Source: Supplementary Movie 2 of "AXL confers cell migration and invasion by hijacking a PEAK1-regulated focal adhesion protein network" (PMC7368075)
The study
The authors activate AXL with its ligand GAS6, or reduce it with an inhibitor (R428) or siRNA, in cultured human triple-negative breast cancer cells, and examine signalling, focal adhesions, migration and invasion.

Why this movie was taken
It is part of the live-imaging test of AXL and focal adhesions. MDA-MB-231 cells express GFP-tagged paxillin (green), used as a focal adhesion marker. Cells were plated on fibronectin-coated glass and serum starved. Two panels: top, labelled "Serum Starved", no GAS6; bottom, labelled "Gas6", imaged while incubated with GAS6-containing medium. Spinning disk confocal, one frame per minute for about 30 min; the printed clock runs from 01 to 29 min. Scale bar 20 µm. White arrowheads appear in some frames; the movie's caption does not explain them, though in the related figure arrowheads mark single adhesions being followed.

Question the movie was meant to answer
How do paxillin-marked focal adhesions behave over time in serum-starved cells with and without GAS6?

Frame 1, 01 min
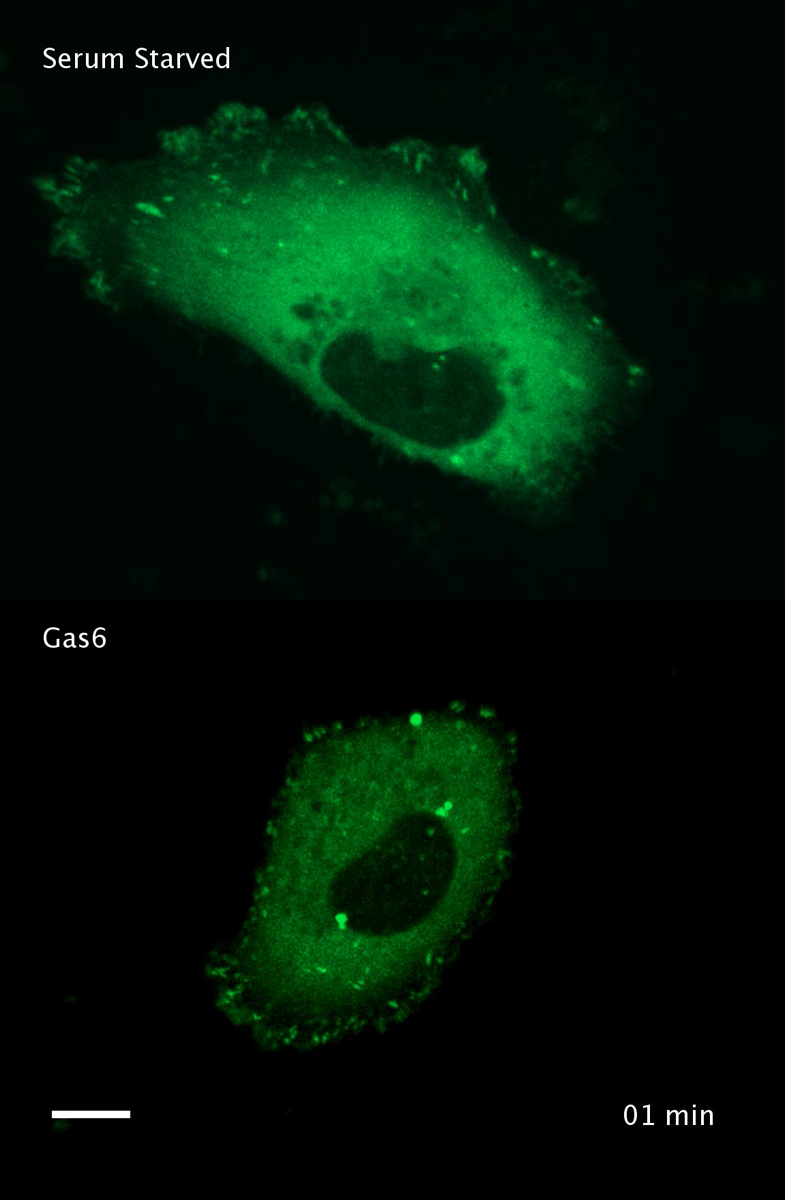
Each cell grips fibronectin through focal adhesions, where integrins crossing the membrane connect to actin through proteins such as talin, vinculin and paxillin. Paxillin is a scaffold that exchanges between cytosol and adhesions. In migrating cells generally, small adhesions form under the protruding edge, then either dissolve within minutes or mature under actomyosin tension; FAK and Src signalling through paxillin promotes turnover. The experiment asks whether GAS6, by activating the receptor kinase AXL, changes that cycle when serum growth factors are absent.

At this point both cells are spread and attached, with much GFP-paxillin still in a diffuse cytosolic pool that is largely excluded from the nucleus. The starved cell gathers paxillin in ragged clusters along its broad, lobed margin, with short streaks further inward, while the smooth margin beside its off-centre nucleus has few; that asymmetry suggests a front, though direction needs movement to confirm. The GAS6 cell carries small, short adhesions around nearly its whole perimeter, densest at one end. Its round, bright bodies, two of them beside the nucleus, are probably aggregates or vesicles rather than adhesions.

One frame cannot show turnover, and with one cell per condition, these starting differences could reflect cell shape or expression level rather than GAS6.

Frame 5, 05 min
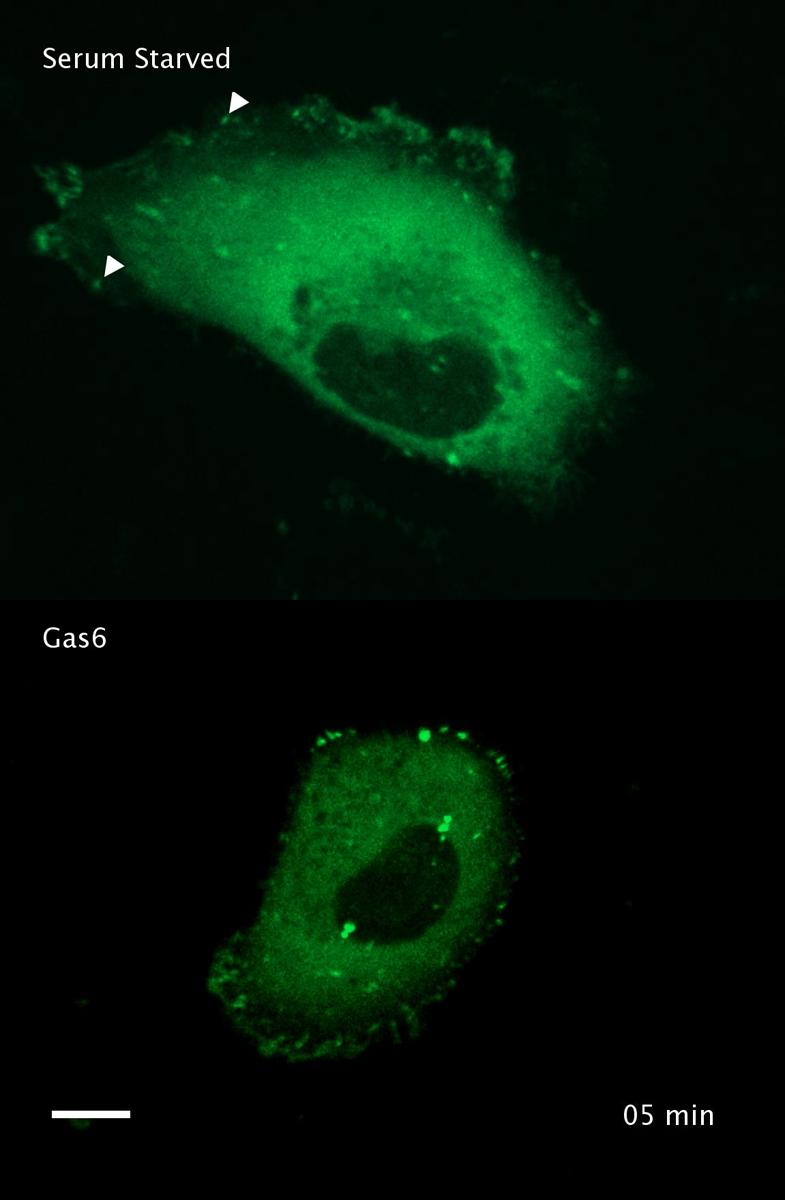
Both cells are remodelling their grip and shifting their bodies within minutes. In the starved cell, protrusion and adhesion move along the broad margin: lobes toward the nuclear end spread outward and fill with ragged paxillin clusters, while a cluster nearer the tapered end thins to a few small dots as its edge smooths. The arrowheads mark small adhesions left on edges that have lost most of their paxillin. An elongated inner streak loses about half its contrast but keeps its place, through partial disassembly or slight defocus. The nucleus shifts about 2 µm toward the broad margin as the opposite, nuclear-side edge begins to withdraw, so turnover and body movement both proceed without GAS6.

The GAS6 cell is moving as a unit. The end opposite its densest adhesions draws in by 6–8 µm, the nucleus follows by about 3 µm and the adhesion-rich end creeps forward about 2 µm, identifying that end as the front; these shifts remain after allowing for a slow slide of the whole field. Some contacts at a rear corner hold their place on the glass while others keep up with the retracting edge, by sliding under contractile tension or by replacement. Several along the flank fade. One cell each cannot yet attribute any difference to AXL.

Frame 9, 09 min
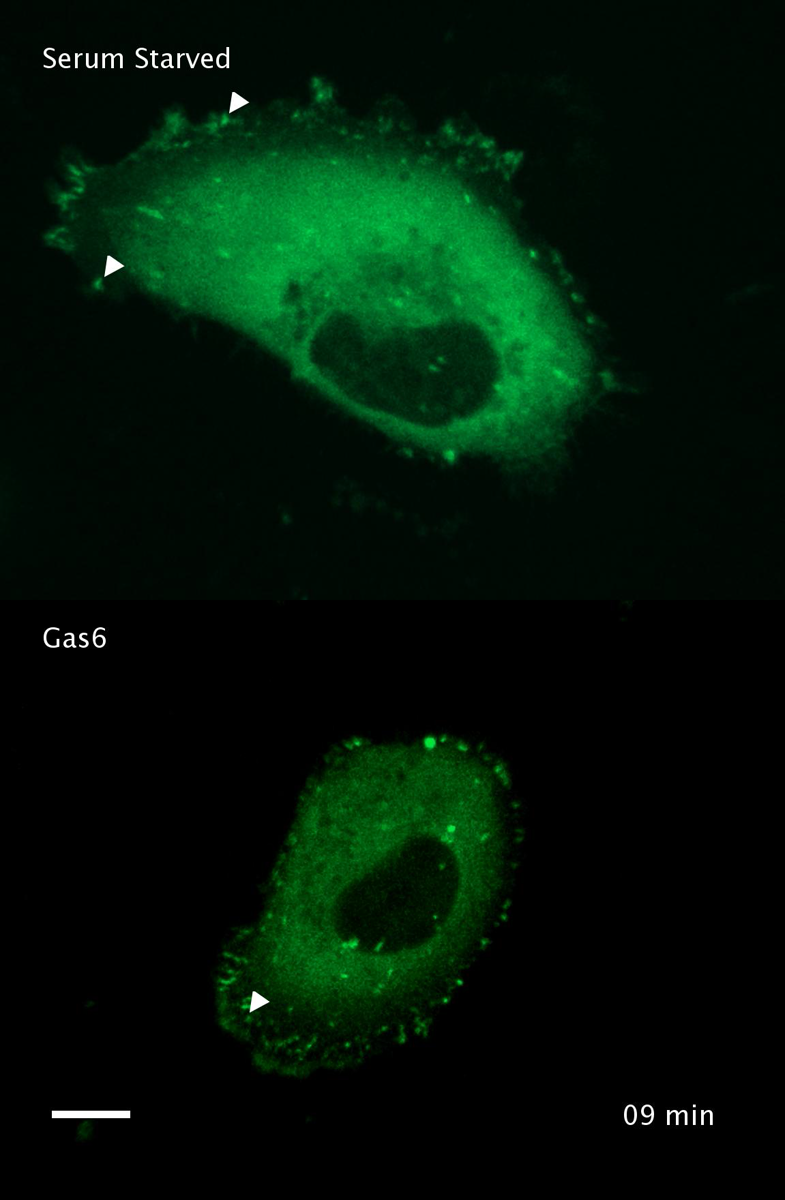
The starved cell is rebuilding grip where it had just lost it. Next to the upper arrowhead, the edge that had smoothed pushes out again as small lobes, and paxillin clusters re-form within about four minutes. Local protrusion probably exposes integrins to fresh fibronectin, seeding new adhesions. Clusters at the tapered tip resolve into short streaks pointing inward, suggesting actomyosin is pulling on them, while the small adhesion at the lower arrowhead and one inner streak stay put. Behind this active edge the nucleus advances about 3 µm toward the broad margin, past adhesions that barely shift, and the nuclear-side edge withdraws by a similar distance. The cell body is therefore travelling over its contacts, not only cycling its margin.

The GAS6 cell keeps crawling: its front advances about 4 µm, while the nucleus and rear follow by 2–3 µm. The leading edge passes its earlier adhesions, leaving a band of small puncta behind it; the arrowhead marks a small adhesion there. Assembly and disassembly probably both contribute, but individual lifetimes remain uncertain. The bodies beside the nucleus shrink and scatter, favouring vesicles or aggregates partly leaving focus.

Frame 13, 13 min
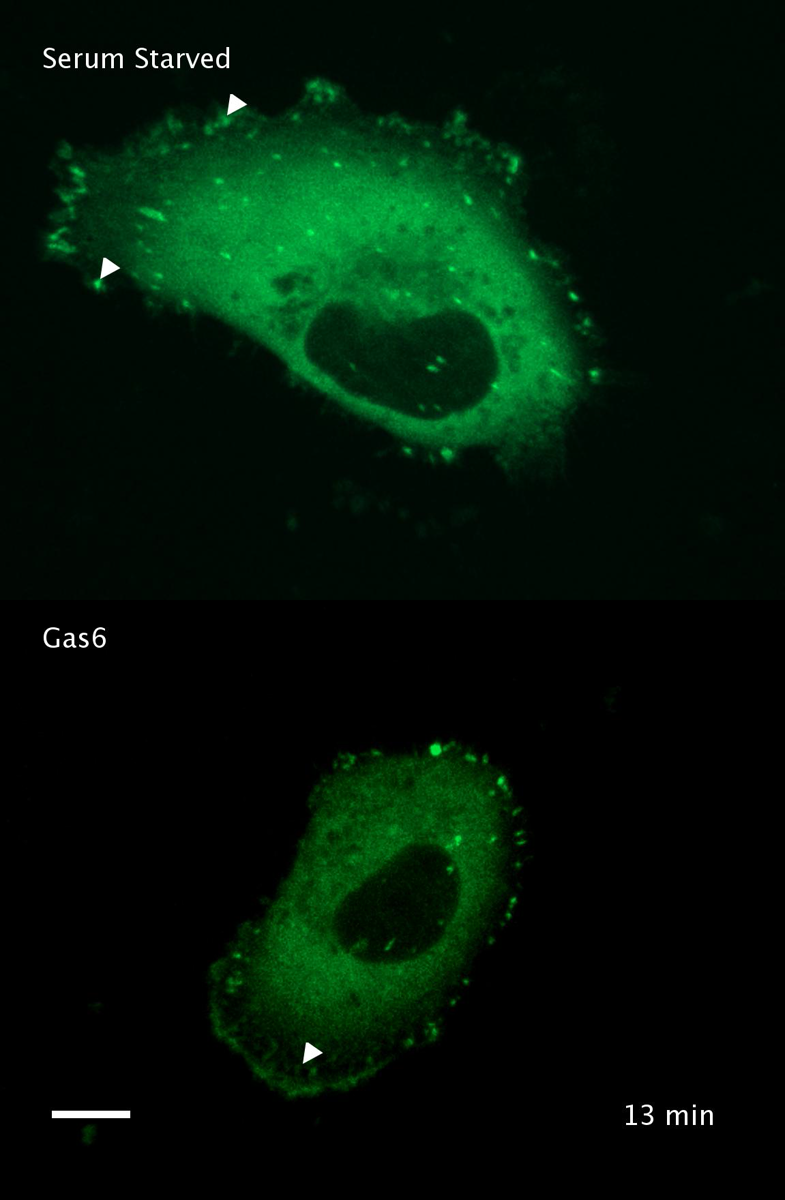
In the GAS6 cell, the front is dismantling its older adhesions while it pushes forward. The adhesion first marked by the arrowhead was brightest near 08 min and fades in place over the next few minutes, after which the arrowhead marks another, and most of the band of puncta behind the edge dims by 13 min. Rear and flank adhesions stay sharp, so local disassembly is more likely than lost focus. The edge advances about 4 µm as a smooth lamellipodium outlined by a thin paxillin rim, probably nascent adhesions or ruffling membrane. The nucleus and rear follow by 2–3 µm, so new grip and release remain coupled to travel.

The starved cell holds its grip longer. Both arrowhead adhesions persist, the lower one brightening, and the inner streak near the tapered tip regains paxillin, so its earlier dimming did not lead to loss. Peripheral lobes keep reshaping, the nucleus drifts another 1–3 µm past fixed contacts, and the nuclear-side edge goes on withdrawing. Many small puncta sharpen across its underside, including beneath the nucleus; appearing together, they may reflect focus settling closer to the glass as well as new assembly.

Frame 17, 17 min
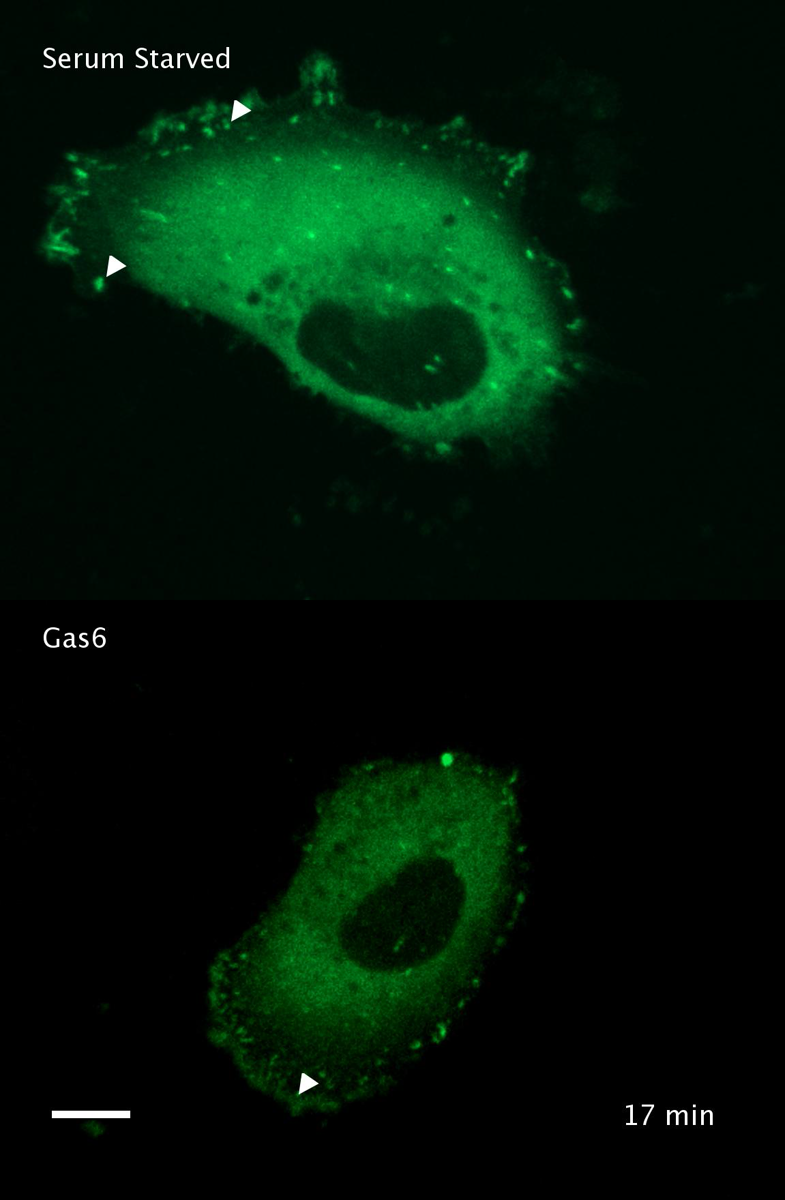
The GAS6 cell has turned its smooth leading rim into new footholds. Between 13 and 17 min the rim breaks up into many discrete paxillin puncta at the front and its adjoining flank, probably nascent adhesions assembling where fresh membrane meets fibronectin. The adhesion marked at 13 min is no longer followed a minute later, and by 15 min the arrowhead marks one closer to the advancing edge, which lasts to 17 min. The front gains about 3 µm, the nucleus 2–3 µm and the rear no more than about 2 µm, while several rear and flank adhesions dim as the cell lets go there.

The starved cell continues to move its body over fixed contacts. Its nucleus shifts 2–3 µm, up toward the broad margin and along toward the tapered tip, and the nuclear-side edge withdraws with dimming adhesions. Puncta beneath the nucleus stay put as it slides over them, supporting substrate-anchored adhesions. One lobe extends roughly 7 µm with short paired streaks forming at its base, while the lower arrowhead adhesion persists. Turnover is therefore local here, with some long-lived contacts.

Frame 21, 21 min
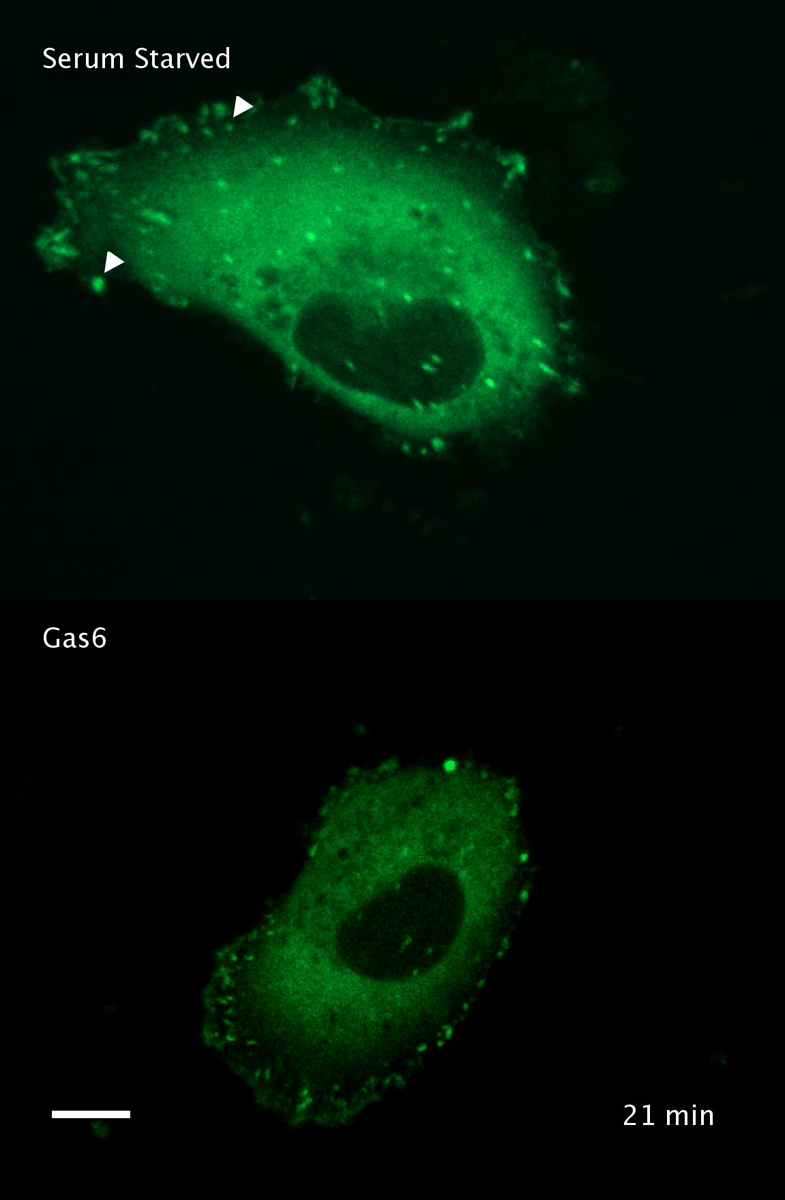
The starved cell's long lobe is only partly held. Its tip, extended by 17 min, shortens by roughly 6 µm, probably because contacts there were too weak to resist contraction or retrograde actin flow, yet the paired streaks at its base keep their positions, so the lobe leaves anchored contacts behind. Elsewhere this cell holds on: the lower arrowhead adhesion, the inner streak and the puncta beneath the nucleus all persist. The nucleus advances only about 1 µm and the nuclear-side edge nearly pauses, so unstable protrusion over long-lived contacts goes with slower body movement in these minutes.

The GAS6 cell continues forward, perhaps more slowly: its front and nucleus each gain 2–3 µm. A new margin extends beyond many of the recent puncta, and a few near the tip gather into brighter, short streaks, suggesting that some mature under tension. The brightest appears at 18 min where the arrowhead had been pointing, so the marked adhesion, or its immediate neighbour, grew instead of dissolving; the arrowhead's disappearance does not record its loss. Several flank adhesions persist too, so GAS6 has not made every contact short-lived.

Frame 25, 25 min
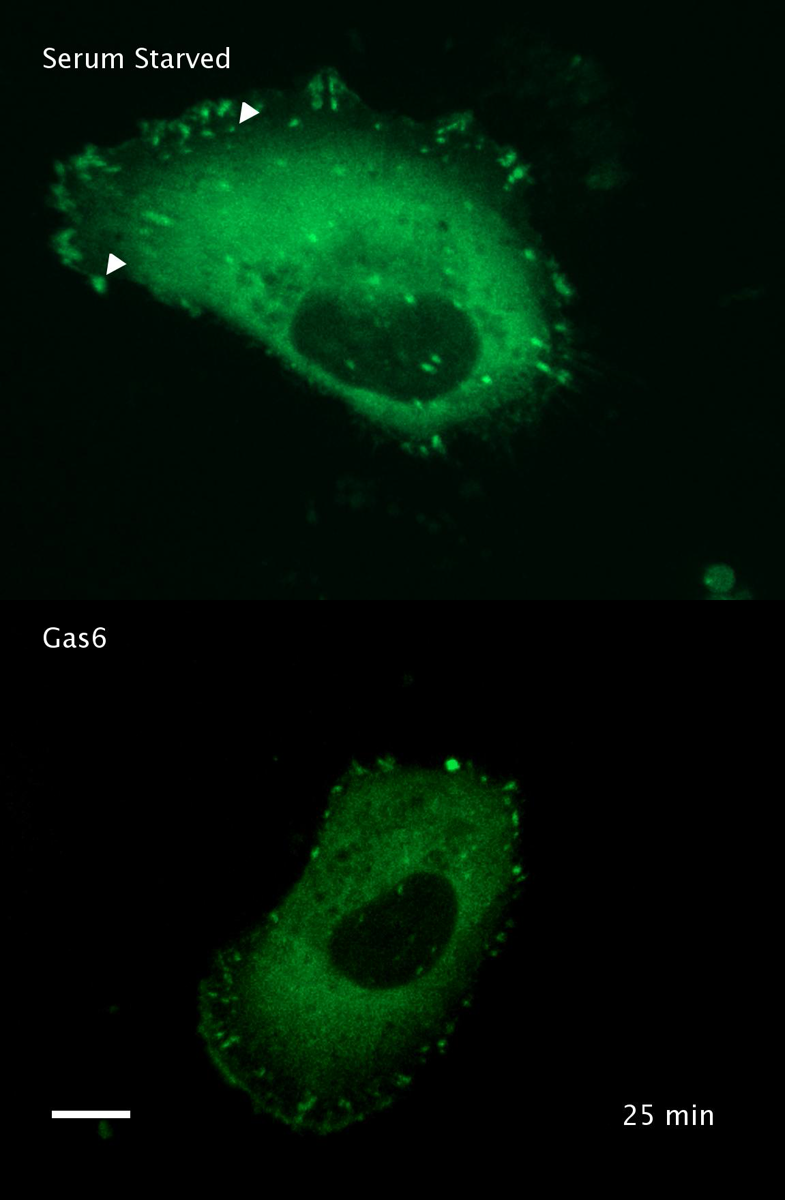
The GAS6 cell keeps replacing many of its front contacts as it crawls, but not all. Many puncta along the front and adjoining flank thin out, while rear contacts stay bright, which favours local disassembly over bleaching or defocus. The brightest streak near the tip behaves differently: it stays in place on the glass and dims only moderately, so a maturing contact survives behind the advancing edge. A smooth paxillin rim re-forms along part of the leading margin, as at 13 min, suggesting another round of protrusion before new adhesions assemble. The front gains 2–3 µm and the nucleus 3–4 µm, but the rear follows by only about 1 µm, so release there now lags.

The starved cell draws in its tapered tip by about 4 µm, and the ragged cluster there shrinks. Yet the lower arrowhead adhesion, the inner streak and the paired streaks beneath the nucleus persist, even as the nucleus slides about 1 µm further toward that tip and the broad margin. Thin fibres extend from the withdrawing nuclear-side edge, probably retraction fibres tethered by contacts that have not let go.

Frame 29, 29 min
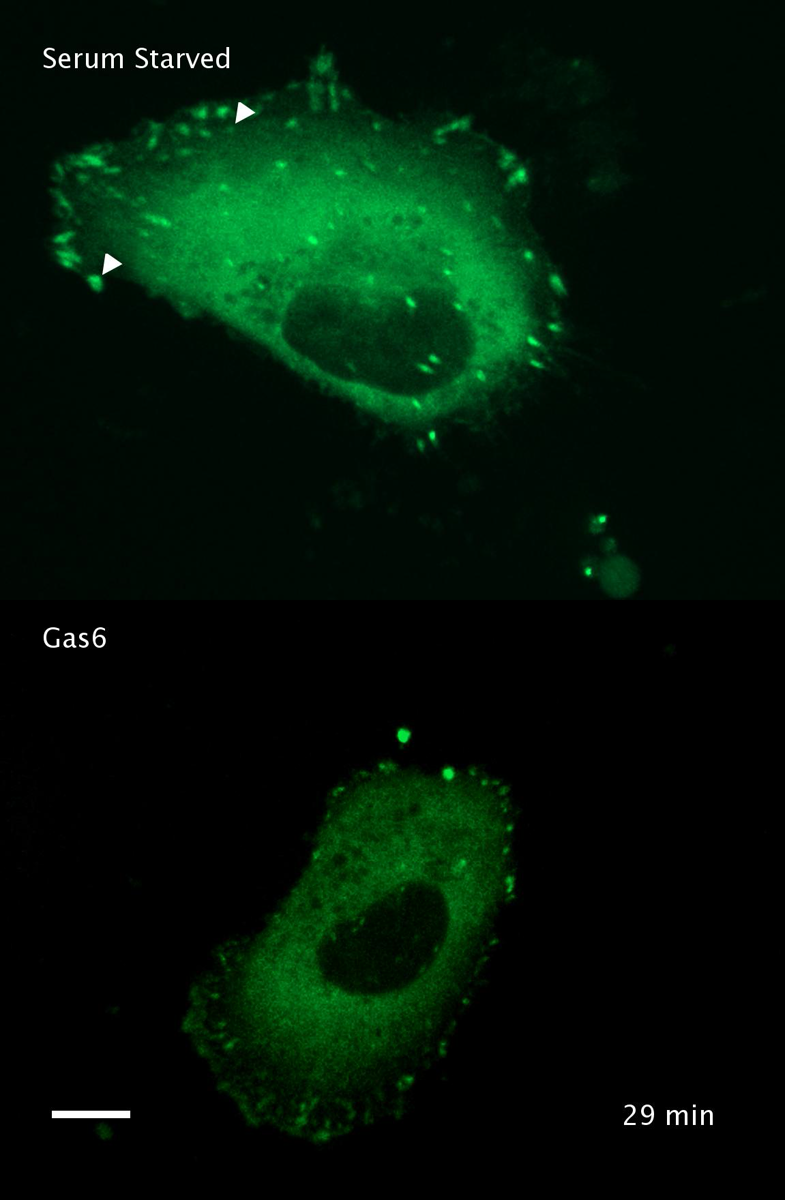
The GAS6 cell completes another round of gripping and advancing. The smooth paxillin rim seen at 25 min breaks up into fine puncta as the front gains roughly 2–4 µm, as happened between 13 and 17 min, probably nascent adhesions seeding under fresh membrane. A new arrowhead appears at the front from 26 to 28 min and is not drawn at 29; a dimmer paxillin patch remains there, so its lifetime is not established. The streak that formed near the tip at 18 min is still traceable, dimmer but in place, after 11 minutes. The nucleus follows by about 3 µm and the rear by 1–2 µm, so the lag in release may be easing.

The starved cell still protrudes, sending out a narrow lobe about 6 µm above its anchored base streaks, but its contacts consolidate: ragged clusters at the tapered end resolve into compact streaks. The lower arrowhead adhesion has kept its place since at least 05 min, becoming more than twice as bright above its surroundings, as expected of a maturing contact. The paired streaks beneath the drifting nucleus remain and have also brightened.

This pairing fits faster front turnover with GAS6, perhaps through AXL, but two cells without AXL inhibition cannot establish that.

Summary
Cells grip fibronectin through integrin adhesions, which paxillin helps organise. Adhesions beneath protruding membrane can dissolve or mature under actomyosin tension.

In the GAS6 cell, the front advanced about 21 µm from 01 to 29 min, the nucleus about 19 µm and the rear about 17 µm, after allowing for an 11 µm slide of the whole field shown by two specks on the glass. Older front adhesions faded by 13 min, a smooth paxillin rim broke into puncta by 17 min, a brighter streak formed at the tip at 18 min and lasted, and a similar rim-to-puncta change followed from 25 to 29 min.

The starved cell kept remodelling its edge, extending a lobe by 17 min, drawing it back by 21 min and protruding again by 29 min over streaks that stayed anchored at its base. Its ragged clusters consolidated into compact streaks, while several inner adhesions persisted. It also travelled: its nucleus moved 13–15 µm toward the broad margin and tapered tip, most of it before 17 min, as the nuclear-side edge withdrew by about 20 µm. The tapered tip itself ended about 4 µm further in. Distances use the printed bar, which makes this cell about 160 µm long, unusually large, so ratios are safer than absolute values.

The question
Partly. Without GAS6, adhesions form and dissolve at the edge, but many persist and become more compact: the lower arrowhead adhesion lasts from at least 05 to 29 min and more than doubles in contrast, and the inner streak and the pair beneath the nucleus can be found from 01 to 29 min. With GAS6, front adhesions are mostly small and more are replaced as the edge advances. Of the brightest spots along the leading margin, roughly 30–35% still had a bright spot in the same place 8 min later in the GAS6 cell, against about 55% in the starved cell, with 12–22% expected by chance. The rule has exceptions: the GAS6 tip streak lasts from 18 to 29 min, and one adhesion beneath the GAS6 nucleus can be followed almost throughout. This fits faster front turnover with GAS6. It does not show that GAS6 or AXL caused it: there is one cell per condition, with different starting shapes and brightness and no AXL inhibition in this movie. Companion movies look consistent, again with single cells: a control-siRNA cell with GAS6 drives out a broad lamella edged with paxillin while its starved partner keeps contacts around its perimeter, and a cell given the AXL inhibitor R428 carries longer, thicker streaks than its control.

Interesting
First, both nuclei slide over stationary adhesions, the starved one by about three quarters of the GAS6 distance without matching advance of its tapered tip. Rear contraction may push it, or actin or microtubule motors may pull it. I am confident of the movement but not the cause. Imaging the nucleus with actin, myosin and microtubules, then inhibiting myosin II or dynein, would separate these.

Second, the GAS6 front twice changes from smooth rim to puncta, at 13–17 and 25–29 min. Protrusion and adhesion assembly may alternate, but two episodes cannot establish a rhythm. Longer, faster TIRF imaging of paxillin with actin, plus edge kymographs across many cells, would test this.

Third, a bright round body stays at the GAS6 cell's rear edge as it retracts, and could be an aggregate or vesicle; confidence is low. Another appears outside the rear at 26 min, already clear of the cell, and shifts before settling, so it is more likely drifting debris than something the cell shed. Membrane and lysosome markers with z-stacks would identify the first.

